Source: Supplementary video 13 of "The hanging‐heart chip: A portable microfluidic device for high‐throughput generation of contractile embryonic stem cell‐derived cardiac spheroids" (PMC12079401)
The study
The authors culture mouse embryonic stem cells (D3 line) as spheroids in hanging droplets on a portable microfluidic chip, under differentiation conditions intended to give heart muscle cells, and test how the spheroids respond to drugs.

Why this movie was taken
It is the 'before' recording of a before/after pair for the 0.01 µM isoproterenol group (caption prints 'μm'), so no drug has been added yet. For this test, spheroids were seeded at 3 × 10^4 cells/mL and cultured for 12 days on the chip. Single panel, transmitted-light view, no fluorescent marker. Each droplet hangs in a round through-hole 2 mm in diameter. Methods give a camera rate of 25 frames/s; no clock or scale bar is visible in the frames supplied.

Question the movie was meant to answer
Without drug, does the spheroid move or change shape over the recording and, if so, where, how often and how regularly?

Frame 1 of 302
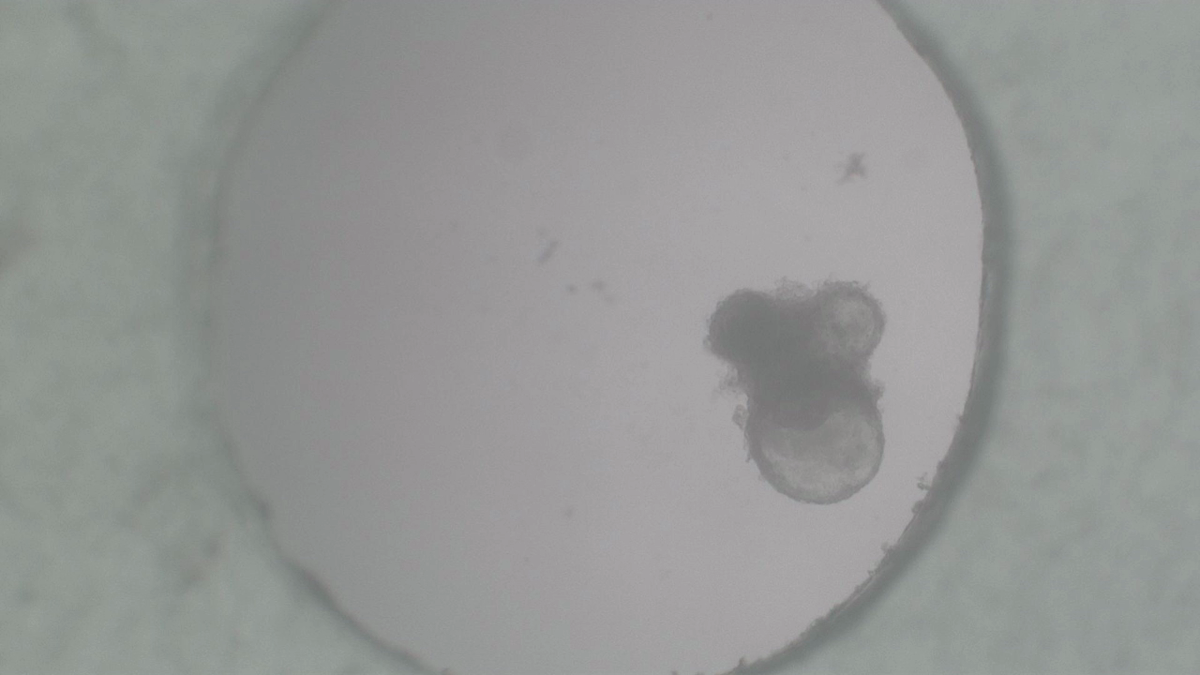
The mouse stem cells have built an embryoid body with three lobes: a thick, opaque cell mass that carries two thin-walled, translucent sacs, one large and one small. Taking the 2 mm hole as a scale, the whole body is roughly 0.6 mm long. The sacs look like fluid-filled cysts, in which an epithelium probably pumps ions and water into a lumen; in other embryoid bodies such cysts are often lined by endoderm-like cells. The dense mass blocks light because many cell layers overlap there. Its frayed edge carries loosely attached cells or debris, probably shed or dying.

If heart muscle has formed among these mixed tissues, pacemaker-like cells should depolarise spontaneously through membrane currents and calcium cycling. Gap junctions would pass the excitation to neighbours, and calcium would trigger actomyosin shortening. A contracting patch could then tug on the compliant cyst walls, which makes their outlines useful places to look for a beat. Isoproterenol, a β-adrenergic agonist, would normally raise cAMP and speed and strengthen that beat, so this drug-free recording sets the baseline.

For now, the body hangs off-centre in its droplet, intact and cystic. Unlabelled transmitted light cannot identify cardiomyocytes, and a single frame cannot tell contraction from rest.

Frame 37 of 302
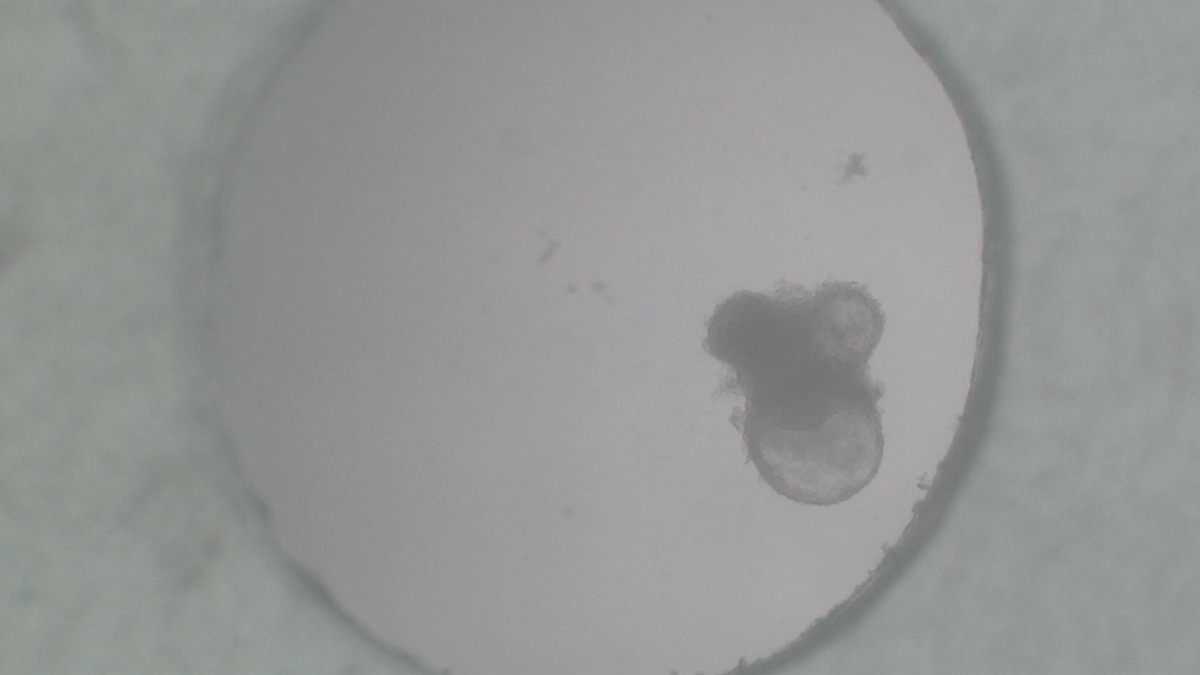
The embryoid body is beating. Over this interval of about 1.2 s it finishes one contraction, rests, and then contracts and relaxes twice more, with the two upstrokes about half a second apart. (The file repeats every sixth frame, so the 25 camera frames/s play out over 30 file frames.) In each beat the flank of the large cyst away from the rim, just below the neck, jumps up to 8 µm toward the rim and the small-cyst end, and then returns. The rim stays fixed to within about 0.1 µm.

A movement that is this fast, reverses itself and repeats is hard to explain by growth, cyst filling or drift. It is what a patch of heart muscle would produce: pacemaker-like cells reach threshold, calcium rises, actomyosin shortens and tugs the compliant cyst wall, and calcium removal lets it recoil. No marker identifies the muscle, so that cell identity is an inference, though a strong one.

By the current frame the tissue is back at rest. Both cysts therefore lie a few micrometres farther from the rim than at the start, where the body was near the peak of a contraction.

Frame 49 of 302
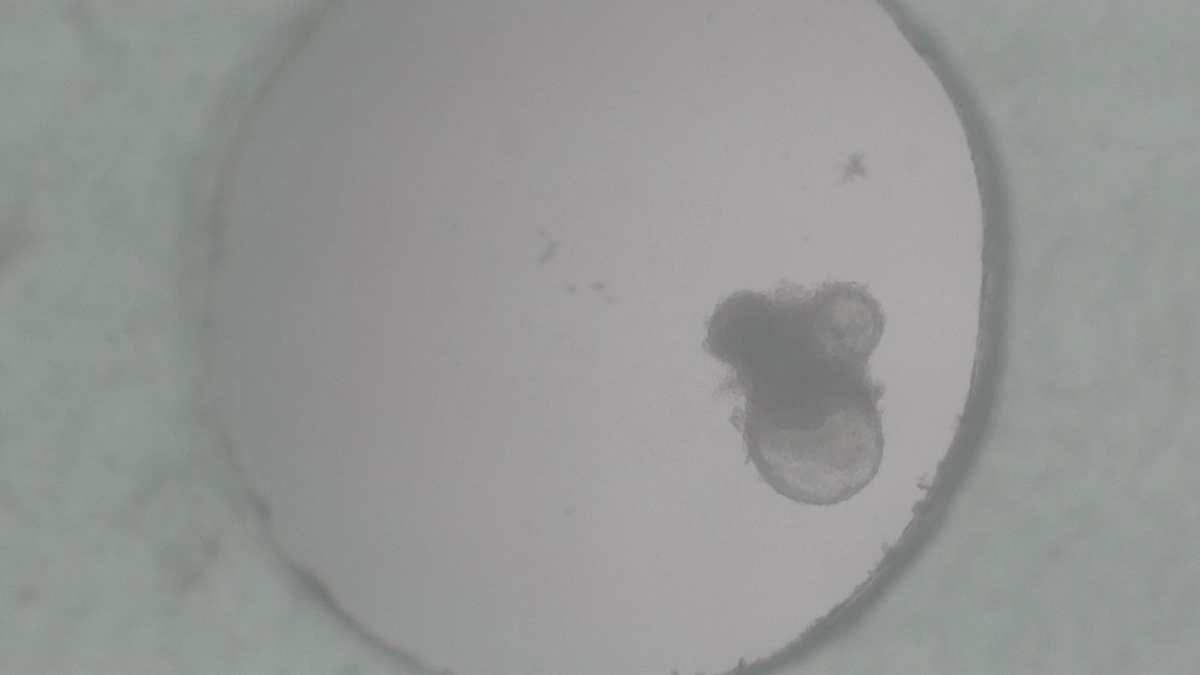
The embryoid body makes one complete beat within this interval of about 0.4 s. The tissue starts at rest, contracts during the first quarter second and has almost fully relaxed by the current frame. The resemblance between the first and last views comes from meeting the same resting shape on either side of the beat.

The upstroke comes about half a second after the last one, which makes three upstrokes with nearly equal spacing, or roughly 120 per minute. Rates in mouse preparations vary widely: embryoid bodies on electrode arrays have been recorded near 230 per minute (PMC3732289), and purified stem-cell-derived heart cells near 43 per minute (PMC4575154). The present rate lies between them.

The evenness of the spacing suggests that one pacemaking region drives the patch, with gap junctions probably spreading the excitation, because competing pacemakers would tend to give irregular intervals.

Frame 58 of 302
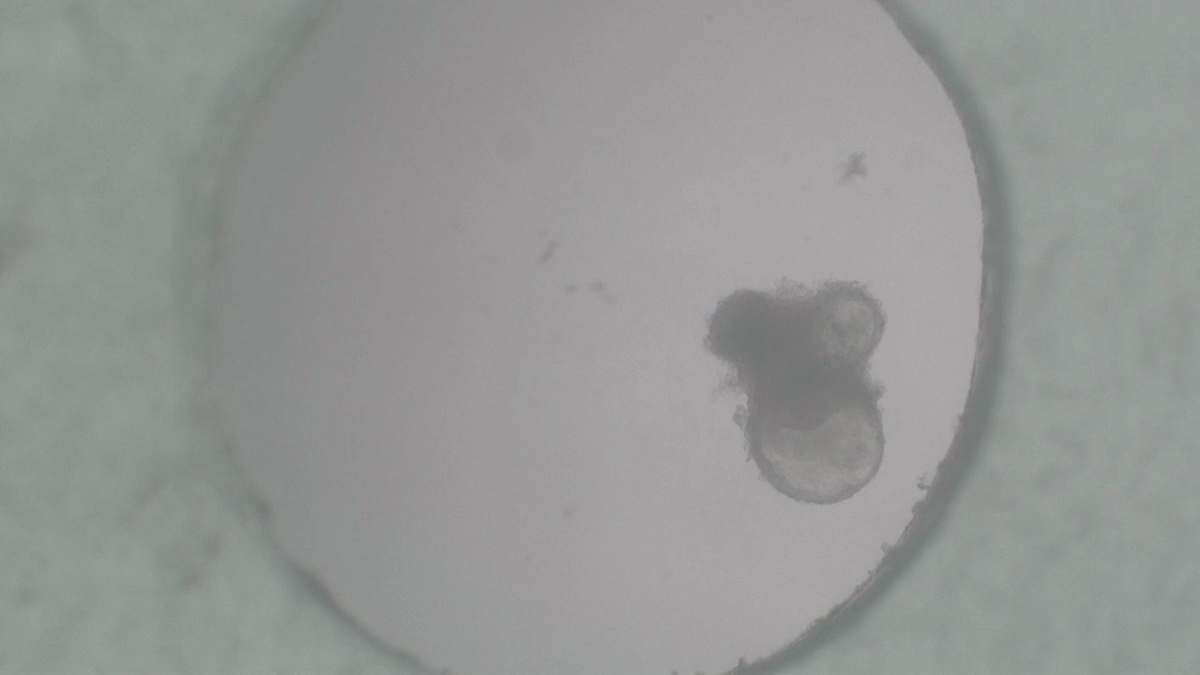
The embryoid body finishes relaxing, rests briefly and then contracts again, all within about 0.3 s, and it is at or close to its peak in the current frame. The upstroke is quick, taking roughly 0.1 s. The large cyst's flank away from the rim moves farthest, by about 8 µm, and the wall beside it is drawn toward the rim-facing side, so the cyst narrows by about 3 µm between its side walls. The lumen border also shifts a few micrometres toward the dense tissue.

The dense lobe's blunt end moves about 6 µm, but it swings in the same general direction as the flank and hardly approaches the small cyst. The beat therefore combines real shortening near the neck and large cyst with a swing of the whole hanging body. The rim-facing edge of the neck moves only about a micrometre and acts like a pivot.

Heart muscle on or near the flank, shortening against this poorly moving side, would probably give both parts of the motion. Rigid rocking alone would not narrow the cyst.

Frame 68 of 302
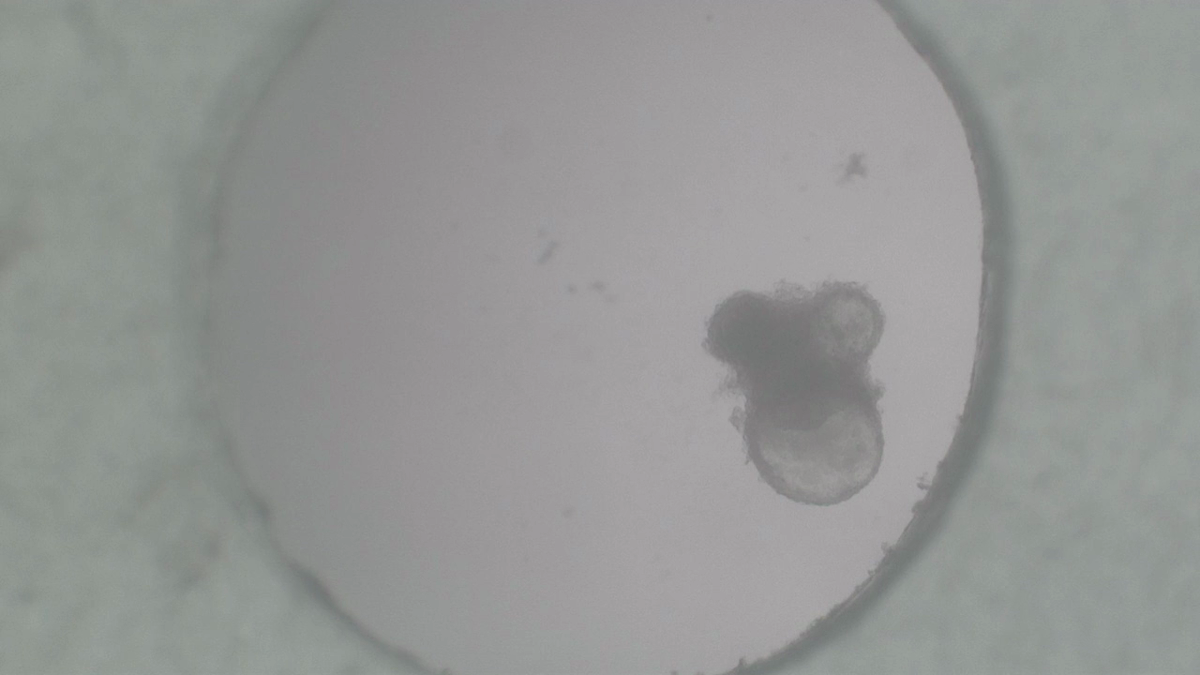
The embryoid body relaxes from the contraction seen a moment ago. The large cyst's flank recoils away from the rim in the first part of this interval, the dense lobe swings back with it, and the body then holds its resting shape to the end, about 0.3 s in all.

Recoil takes longer than contraction: most of the movement reverses within 0.15 to 0.2 s, while shortening took about 0.1 s. In heart muscle this asymmetry is expected, because calcium is released into the cytoplasm quickly but must then be pumped back into stores and out of the cell before myosin lets go. The stretched cyst wall and neighbouring tissue then spring back.

The shortened state lasts about 0.18 s between half-contracted and half-relaxed. The tissue returns to the same resting position as after earlier beats, so contraction leaves no lasting deformation and the tissue behaves elastically on this time scale.

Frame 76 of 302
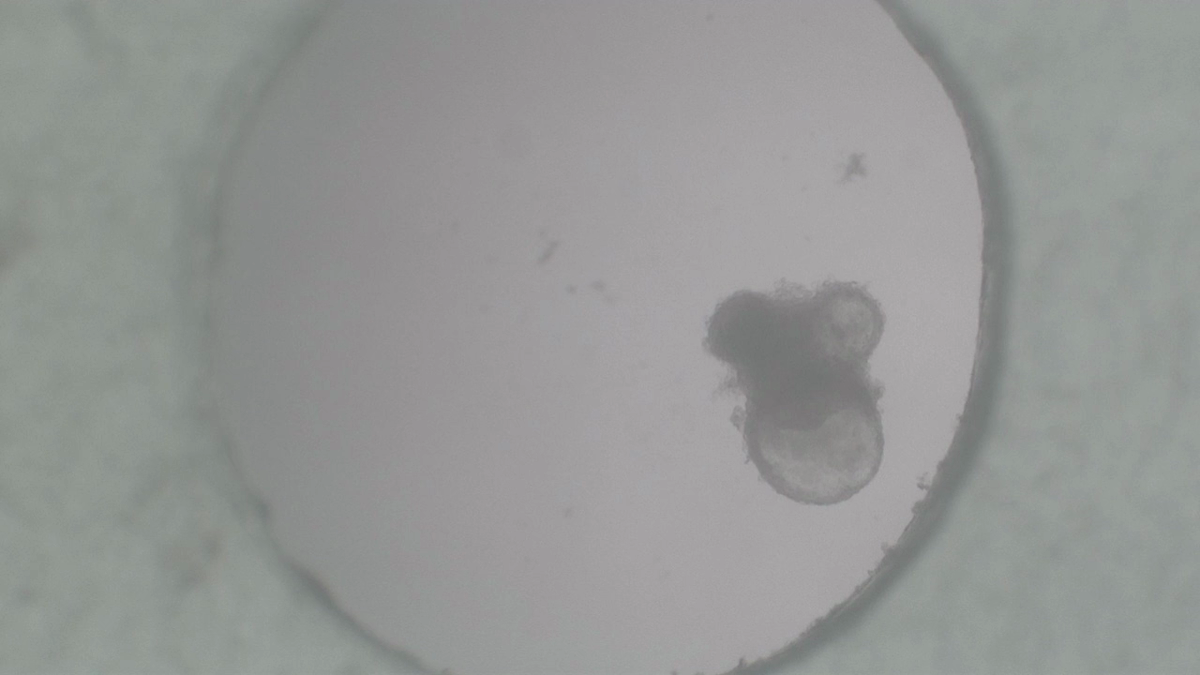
The embryoid body beats again almost at once: it contracts early in this interval of about 0.27 s and is about two-thirds relaxed by the current frame. The large cyst's flank away from the rim has gone in and come most of the way back, so the first and last views look similar although a beat lies between them.

The rest before this beat lasted only a fraction of a second. In cells with pacemaker behaviour, membrane currents and calcium release drift the voltage back to threshold soon after each beat, and the interval depends on how steep that drift is. Here the upstrokes keep arriving just under half a second apart, which points to steady automaticity.

The amplitude matches earlier beats, so the patch recovers enough calcium and membrane excitability in the short pause to contract fully again.

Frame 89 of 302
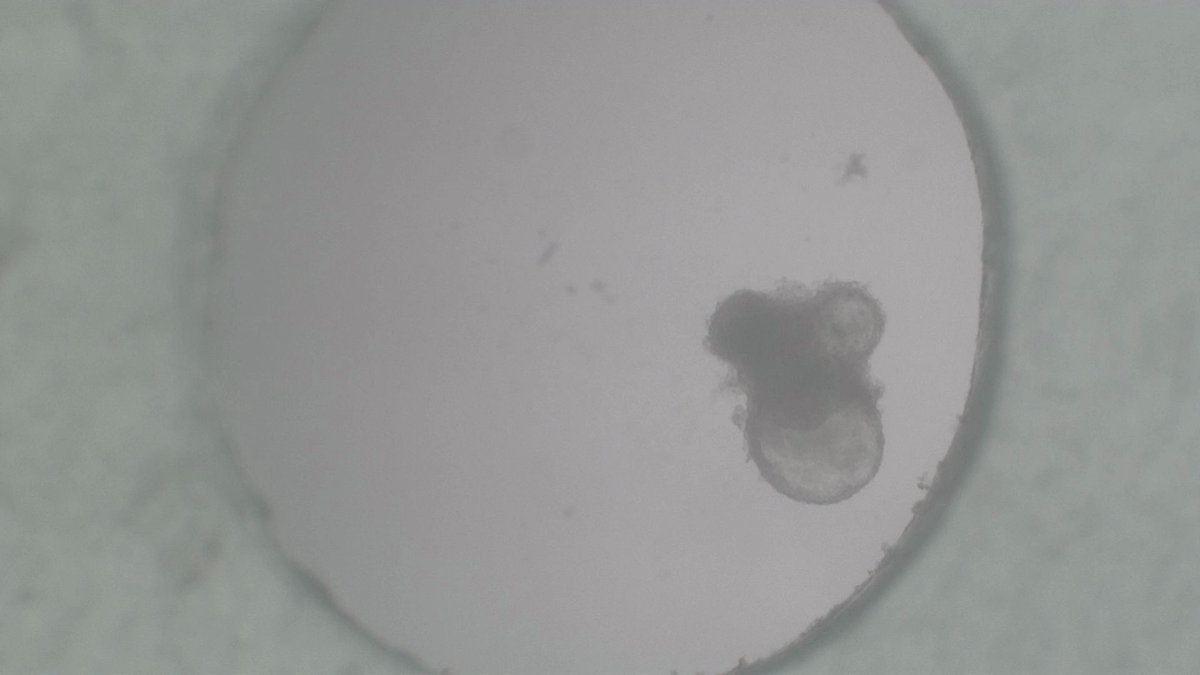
The embryoid body completes its relaxation, rests for about a fifth of a second and contracts once more, all within about 0.4 s. In the current frame it is just past the peak and starting to let go, with the large cyst's flank still displaced toward the rim.

This sixth upstroke keeps the half-second spacing, so the rate remains close to 120 per minute. Nothing suggests missed or extra beats. A patch with weak electrical coupling might show partial or skipped contractions as some cells failed to follow, so the uniform size of the beats suggests that the same muscle is recruited each time.

The dense lobe and both cysts move in step with the flank by eye. Whether each contains muscle, or is simply pulled by it, cannot be told from the outlines.

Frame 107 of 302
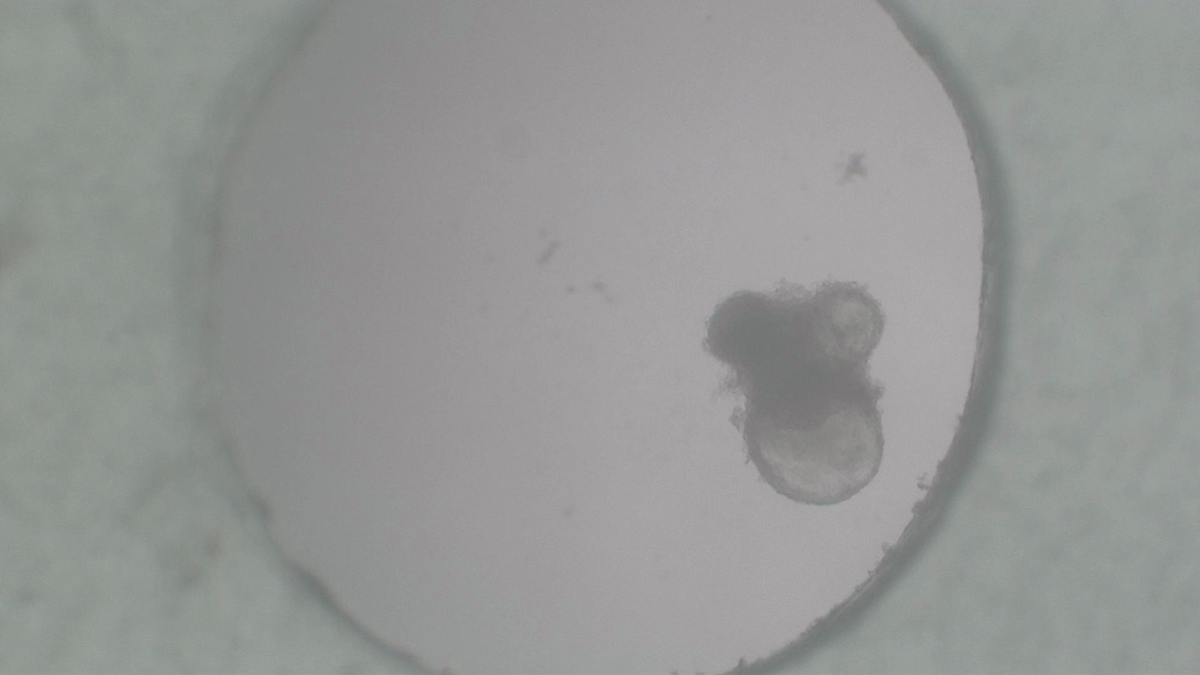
The embryoid body relaxes from one beat and then goes through nearly the whole of the next within this 0.6 s interval; in the current frame the recoil is about four-fifths done. The dense lobe and the large cyst therefore lie a few micrometres farther from the nearby rim than at the start, when the tissue was still contracted.

A shared shift of the lobes might look like passive settling, but it repeats in time with the narrowing of the large cyst and returns to the same place. The shift is more likely a mechanical result of the contraction. A muscle patch placed off-centre pulls unequally, and a body hanging freely in fluid has little to hold it, so it swings as it shortens.

The seventh upstroke again follows the sixth by about half a second, and the drive remains regular.

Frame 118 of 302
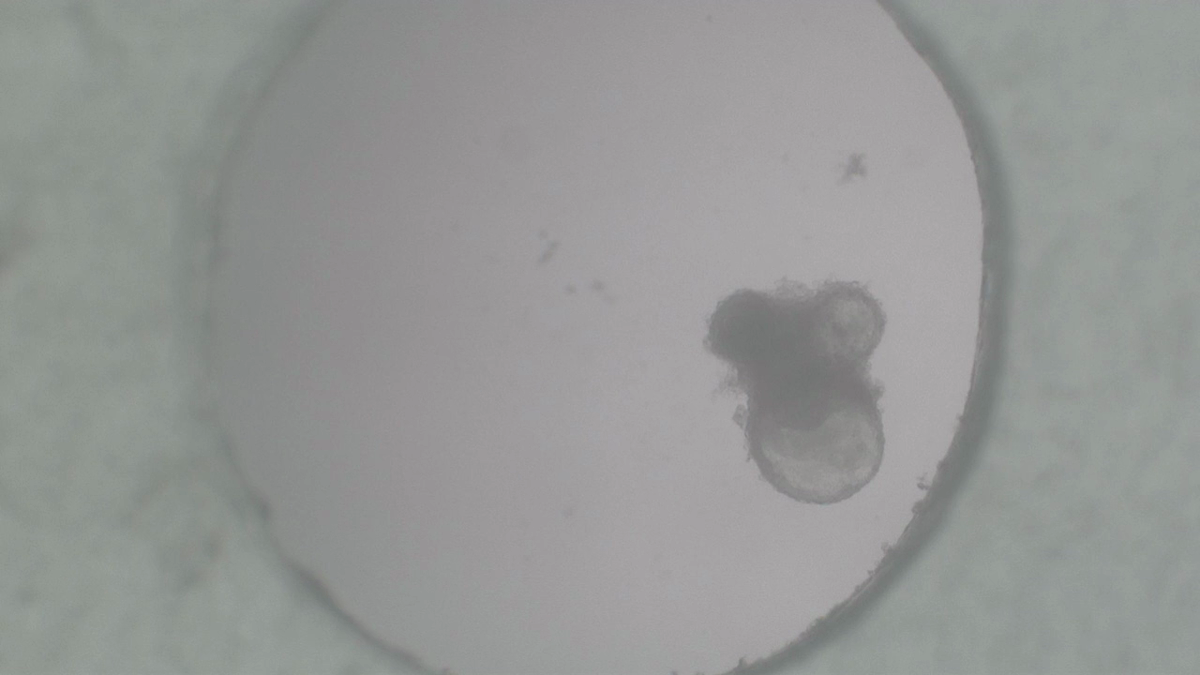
The embryoid body finishes relaxing, rests, and contracts to its peak by the current frame, about 0.37 s later. The large cyst's flank away from the rim has been drawn up to 8 µm, and the lumen border has shifted a few micrometres with the dense tissue. The far end of the cyst and the dense lobe's blunt end have swung the same way.

The contraction begins about half a second after the previous one, the eighth upstroke in turn. The lumen probably transmits some of the force: fluid cannot be compressed, so shortening in one part of the wall pulls or bulges the rest, and a thin epithelium gives way easily. This may be why a patch of unknown size visibly moves the entire cyst.

The pattern has the same sites and direction as the earlier beats, so a single contractile region probably drives them.

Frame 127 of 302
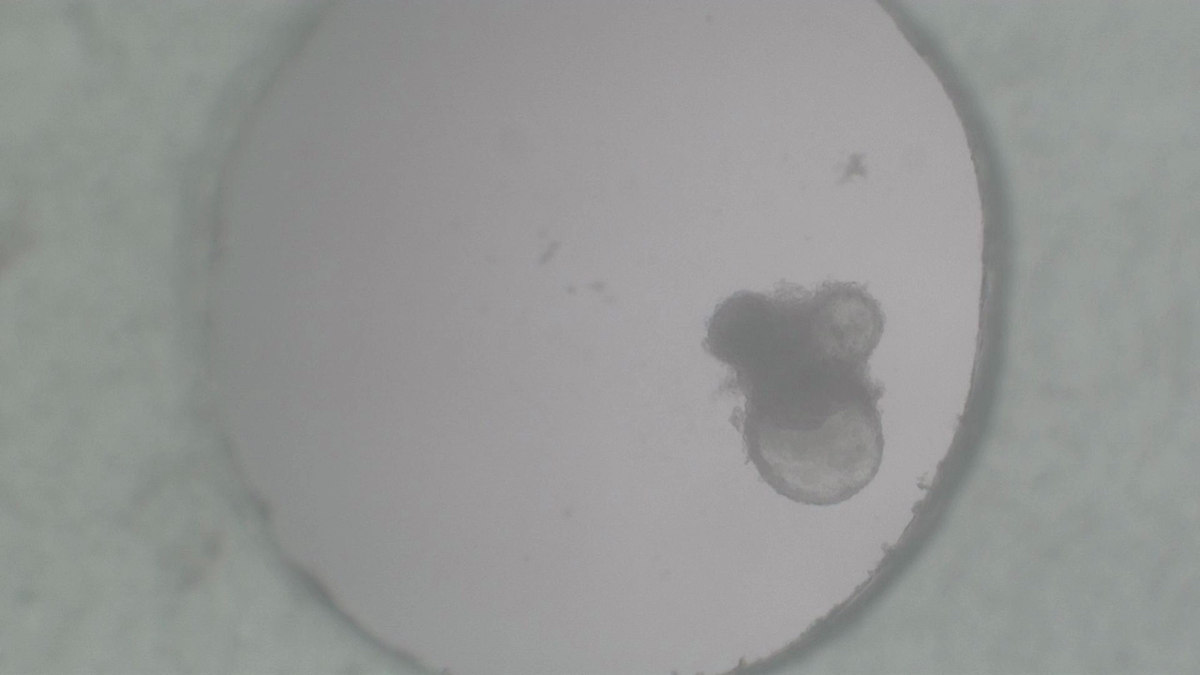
The embryoid body relaxes. The large cyst's wall on the side away from the rim moves outward by several micrometres during the first part of this 0.3 s interval, and the small cyst and dense lobe swing back with it. The tissue then lies at rest to the end.

The outward movement is recoil from the contraction reached at the end of the last interval, so it marks calcium removal and release of actomyosin. The cyst looks slightly broader because tension across it has eased, bringing its side walls about 3 µm farther apart, back to their resting spacing.

Its speed matches the previous relaxations, so the muscle is handling calcium in the same way from beat to beat. The wall's own elasticity and the pressure of fluid in the lumen probably supply the restoring force.

